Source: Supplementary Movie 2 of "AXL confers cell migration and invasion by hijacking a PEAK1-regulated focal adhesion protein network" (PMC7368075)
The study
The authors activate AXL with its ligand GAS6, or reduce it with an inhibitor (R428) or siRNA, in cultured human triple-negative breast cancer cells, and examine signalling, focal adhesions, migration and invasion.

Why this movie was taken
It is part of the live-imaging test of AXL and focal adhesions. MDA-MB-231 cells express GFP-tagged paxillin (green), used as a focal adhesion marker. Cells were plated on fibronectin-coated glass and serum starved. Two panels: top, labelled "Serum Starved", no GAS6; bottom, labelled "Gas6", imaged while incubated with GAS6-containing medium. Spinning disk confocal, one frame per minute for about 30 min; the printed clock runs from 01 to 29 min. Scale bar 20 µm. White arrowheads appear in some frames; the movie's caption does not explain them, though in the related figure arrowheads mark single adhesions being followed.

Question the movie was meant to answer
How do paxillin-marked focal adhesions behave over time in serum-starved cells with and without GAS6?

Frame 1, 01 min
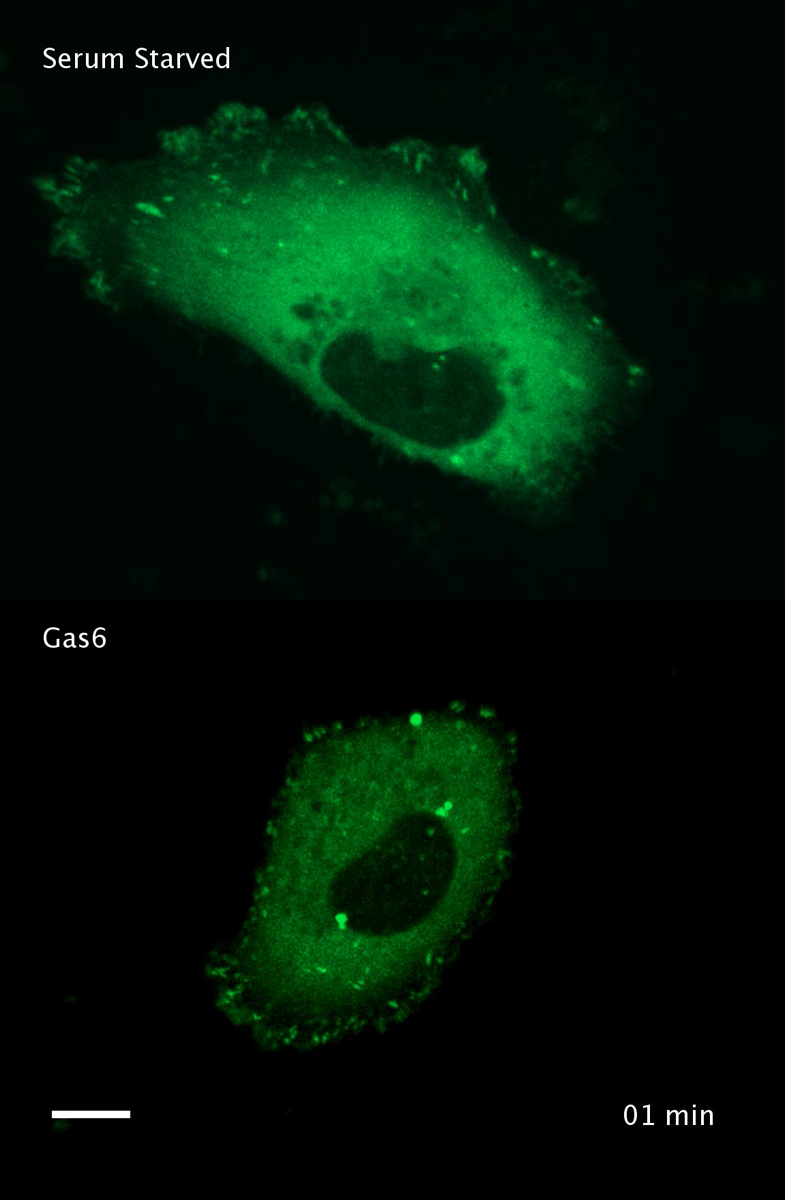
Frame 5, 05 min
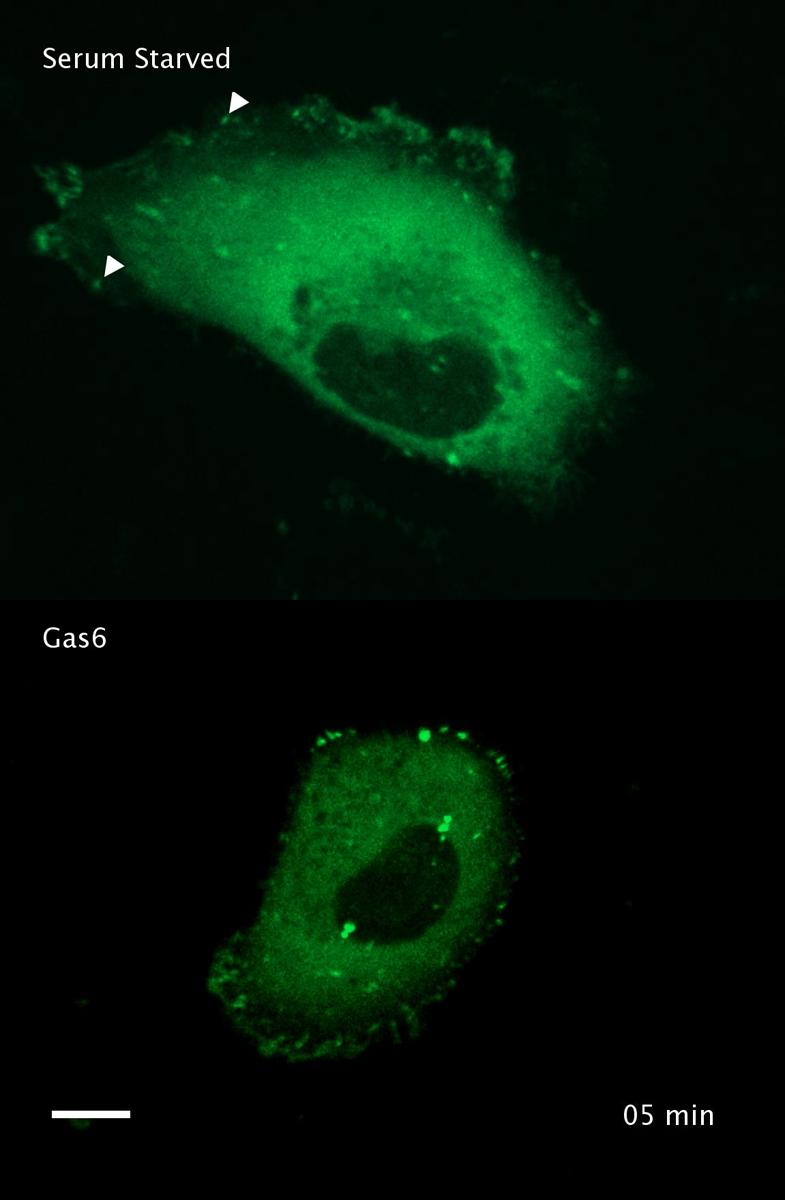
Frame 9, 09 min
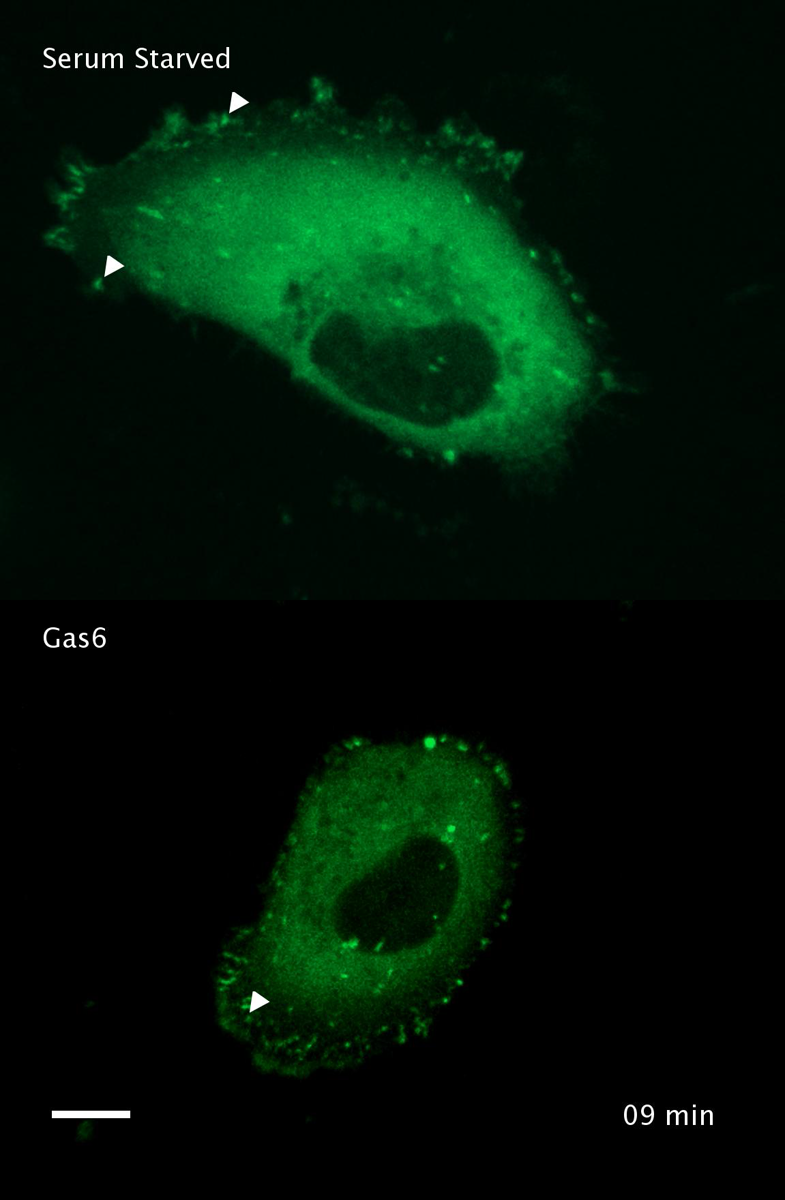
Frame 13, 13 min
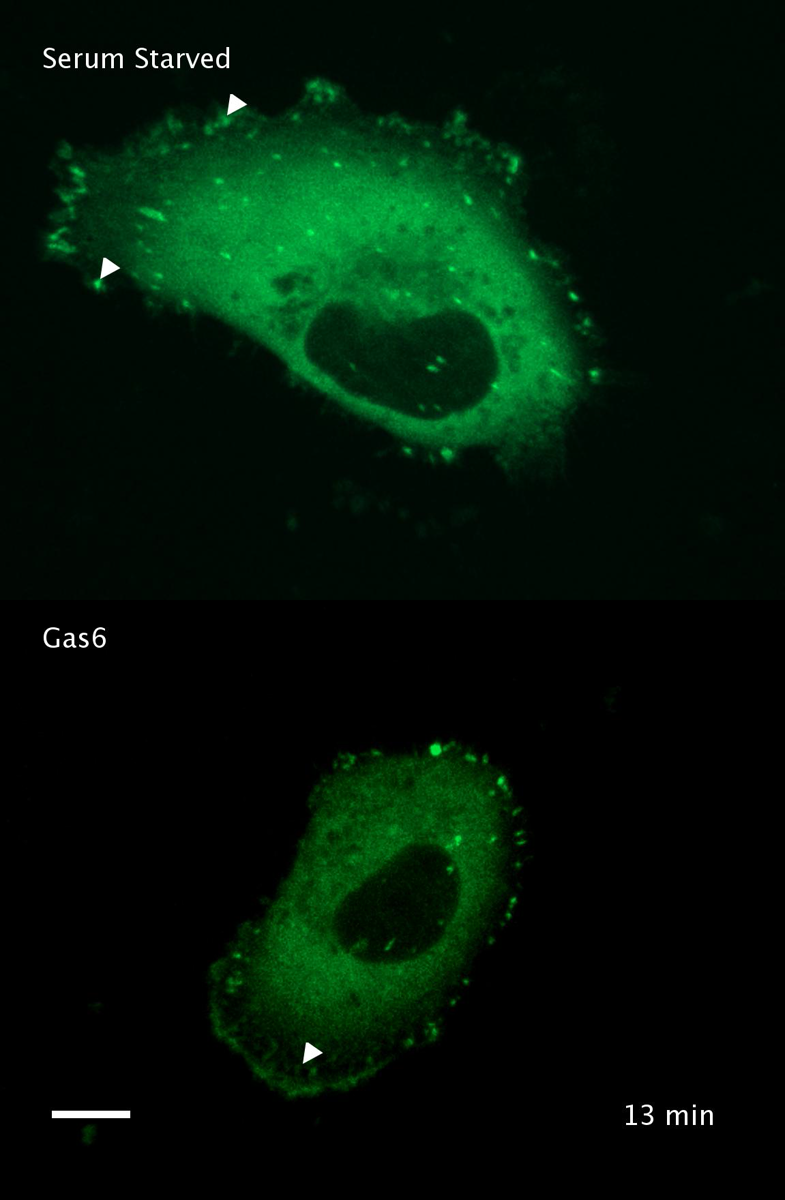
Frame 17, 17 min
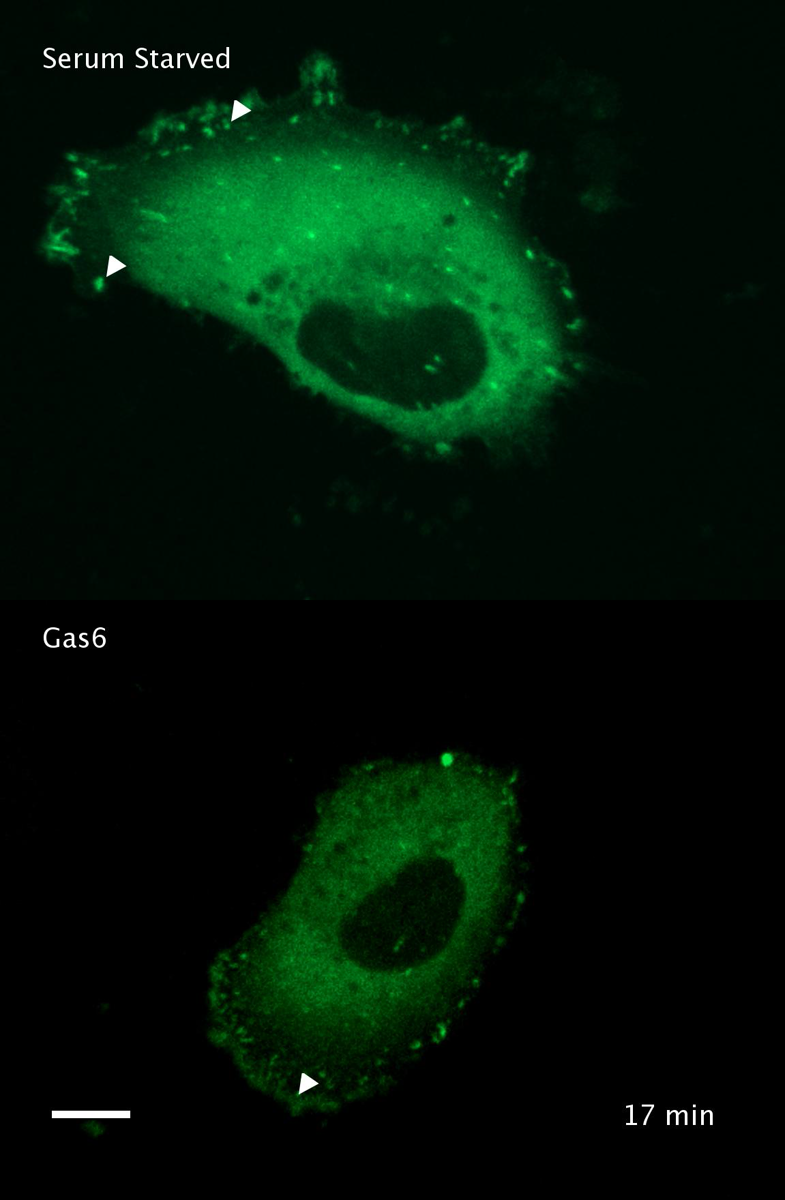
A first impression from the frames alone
Sliding and stationary adhesions coexist within a few micrometres of each other. Seen: the paired adhesions beneath the nucleus keep their place to within about 2-3 µm. A bright contact at the nuclear-side edge, a short distance away, shifts steadily inward by several µm with the retracting edge. It changes from one blob into two or three short streaks. A streak at the blunt end also appears to shift inward, most clearly around 13-18 min. Known: in other cells, trailing adhesions can slide under contractile tension, or treadmill by assembling at the inner end. Inference: this starved cell may run two mechanically distinct adhesion classes side by side. A fixed-position survival score would then count a sliding contact as lost, although it never disassembled. This matters for any turnover comparison between the two cells.

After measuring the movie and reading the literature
Adhesions slide where the cell edge retracts
In one starved breast cancer cell, 7 of 10 adhesions at retracting stretches of edge moved inward quickly while only 3 of 53 elsewhere did, an ordinary and already described sliding behaviour that does not show whether there are two distinct kinds of adhesion.

What cannot be tested comes first: these movies cannot separate true sliding from treadmilling, nor show that tension is the cause. That needs photoactivation, force imaging and myosin inhibition.

What is seen is simple. The starved cell draws in its nuclear-side margin, and a bright paxillin contact there travels inward 8.7 µm in 28 minutes, while the pair beneath the nucleus moves 2.3-2.9 µm. Its kymograph is one oblique band and its front and rear shift nearly equally. Crops through the fastest stretch show one object changing shape, so replacement is unlikely.

Drift is not the answer. The glass specks move independently, so I measured contacts against each other: the edge contact closes on nuclear contact A from 24.2 to 17.8 µm, and on a nearly fixed edge neighbour from 12.4 to 7.6 µm. Across the cell, 7 of 10 tracks at retracting edge exceed 0.2 µm/min, against 2 of 29 at other edge and 1 of 24 inside.

Several results go against the first reading. The named contacts are 18-24 µm apart, not a few. The blob does not split: one neighbour was present from frame 1, another arises on its own, and the main contact narrows. Nearly all contacts shift inward (91%), and a smooth contraction field explains half of the velocity variance. Whether there are two mechanical classes stays open: a one-component fit is preferred, but that test would usually miss a minority only threefold faster.

The pattern repeats in the starved siCTRL cell of Movie 3 (5 of 8 against 2 of 16 at other edge). DMSO leans the same way without significance; GAS6 and R428 do not show it. The siPEAK1 cells have no strongly retracting edge, so their stillness is a noise check, not a test. I claim it for two starved cells only.

The paper reports appearance-to-disappearance lifetimes, says nothing about sliding and gives no rule for moving contacts; Figs 3, 7 and 8, the Peer Review File and Reporting Summary add none. The warning about fixed-position scoring is sound in principle, since the edge contact is over 2 µm from its start by frame 8, but nothing shows the authors scored that way.

Fixed and trailing-edge sliding adhesions in one cell are already described in fly follicle cells, with cultured-cell precedents cited there (PMC8610420), and contractility-driven sliding is established (PMC11217342). What remains new is only the cell line and starved state. Real, but ordinary.

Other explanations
Mechanisms of the movement: (1) Treadmilling as sole mechanism, ~15%: compatible with constant outline, needs photoactivation. (2) Discrete replacement, ~4%: no gap or second band. (3) Stage drift or focus, ~1% for the relative motion: distances between contacts change by 5-7 µm. (4) The blob is an aggregate rather than an adhesion, ~5%: rounder and brighter than most early on, streak-like later.
Separate question, two mechanically distinct classes (~20%): neither supported nor excluded. Log residual speed prefers one component (BIC 126.9 versus 139.5, n=63), but simulation shows that this test finds a true second class only 2-17% of the time when it is 3 times faster and makes up 10-25% of tracks, as here (67-92% if 5 times faster). The sharp location count (7/10 versus 3/53) fits either two classes or one kind of adhesion under locally different pull.

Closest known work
Nearest: PMC8610420 (opened), migrating Drosophila follicle cells: front-formed adhesions stay fixed, a different rear adhesion slides with the trailing edge (mean lifetime 34 versus 13 min); it cites Smilenov 1999, Ballestrem 2001, Laukaitis 2001, Wehrle-Haller and Imhof 2003 and others for sliding in cultured cells (those not opened). Same: fixed and sliding contacts in one cell, the sliding ones following the retracting edge. Differs: organism, tissue, clear two-class behaviour. Left as new: only the cell line and starved state. Also opened: PMC11217342, contractility-driven centripetal sliding then disassembly after KANK1 activation; PMC8007706, inward sliding with mutant beta3 integrin in NIH-3T3; PMC6686007, adhesion dynamics differ between protruding and retracting edges and it refers to sliding adhesions; PMC3323582, FA turnover in MDA-MB-231, no sliding in the passages returned.

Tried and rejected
Registration on glass specks: specks move independently. Raw auto-track speeds across panels: contaminated by whole-panel shift, replaced by median-subtracted ones. Named tracks for the middle edge contact collapsed onto the main blob, so crops and kymograph were used. One auto track at (397,304), away from the edge, excluded as a suspected vesicle. My earlier use of the one-component fit as evidence against two classes: withdrawn, since the test has little power at a threefold difference. Fixed-position survival: the edge contact is over 2 µm from its start by frame 8, nuclear contacts by 18 and 26, without drift removal; no evidence the authors scored this way. Generalising to all conditions: rejected, GAS6 and R428 panels do not show it.

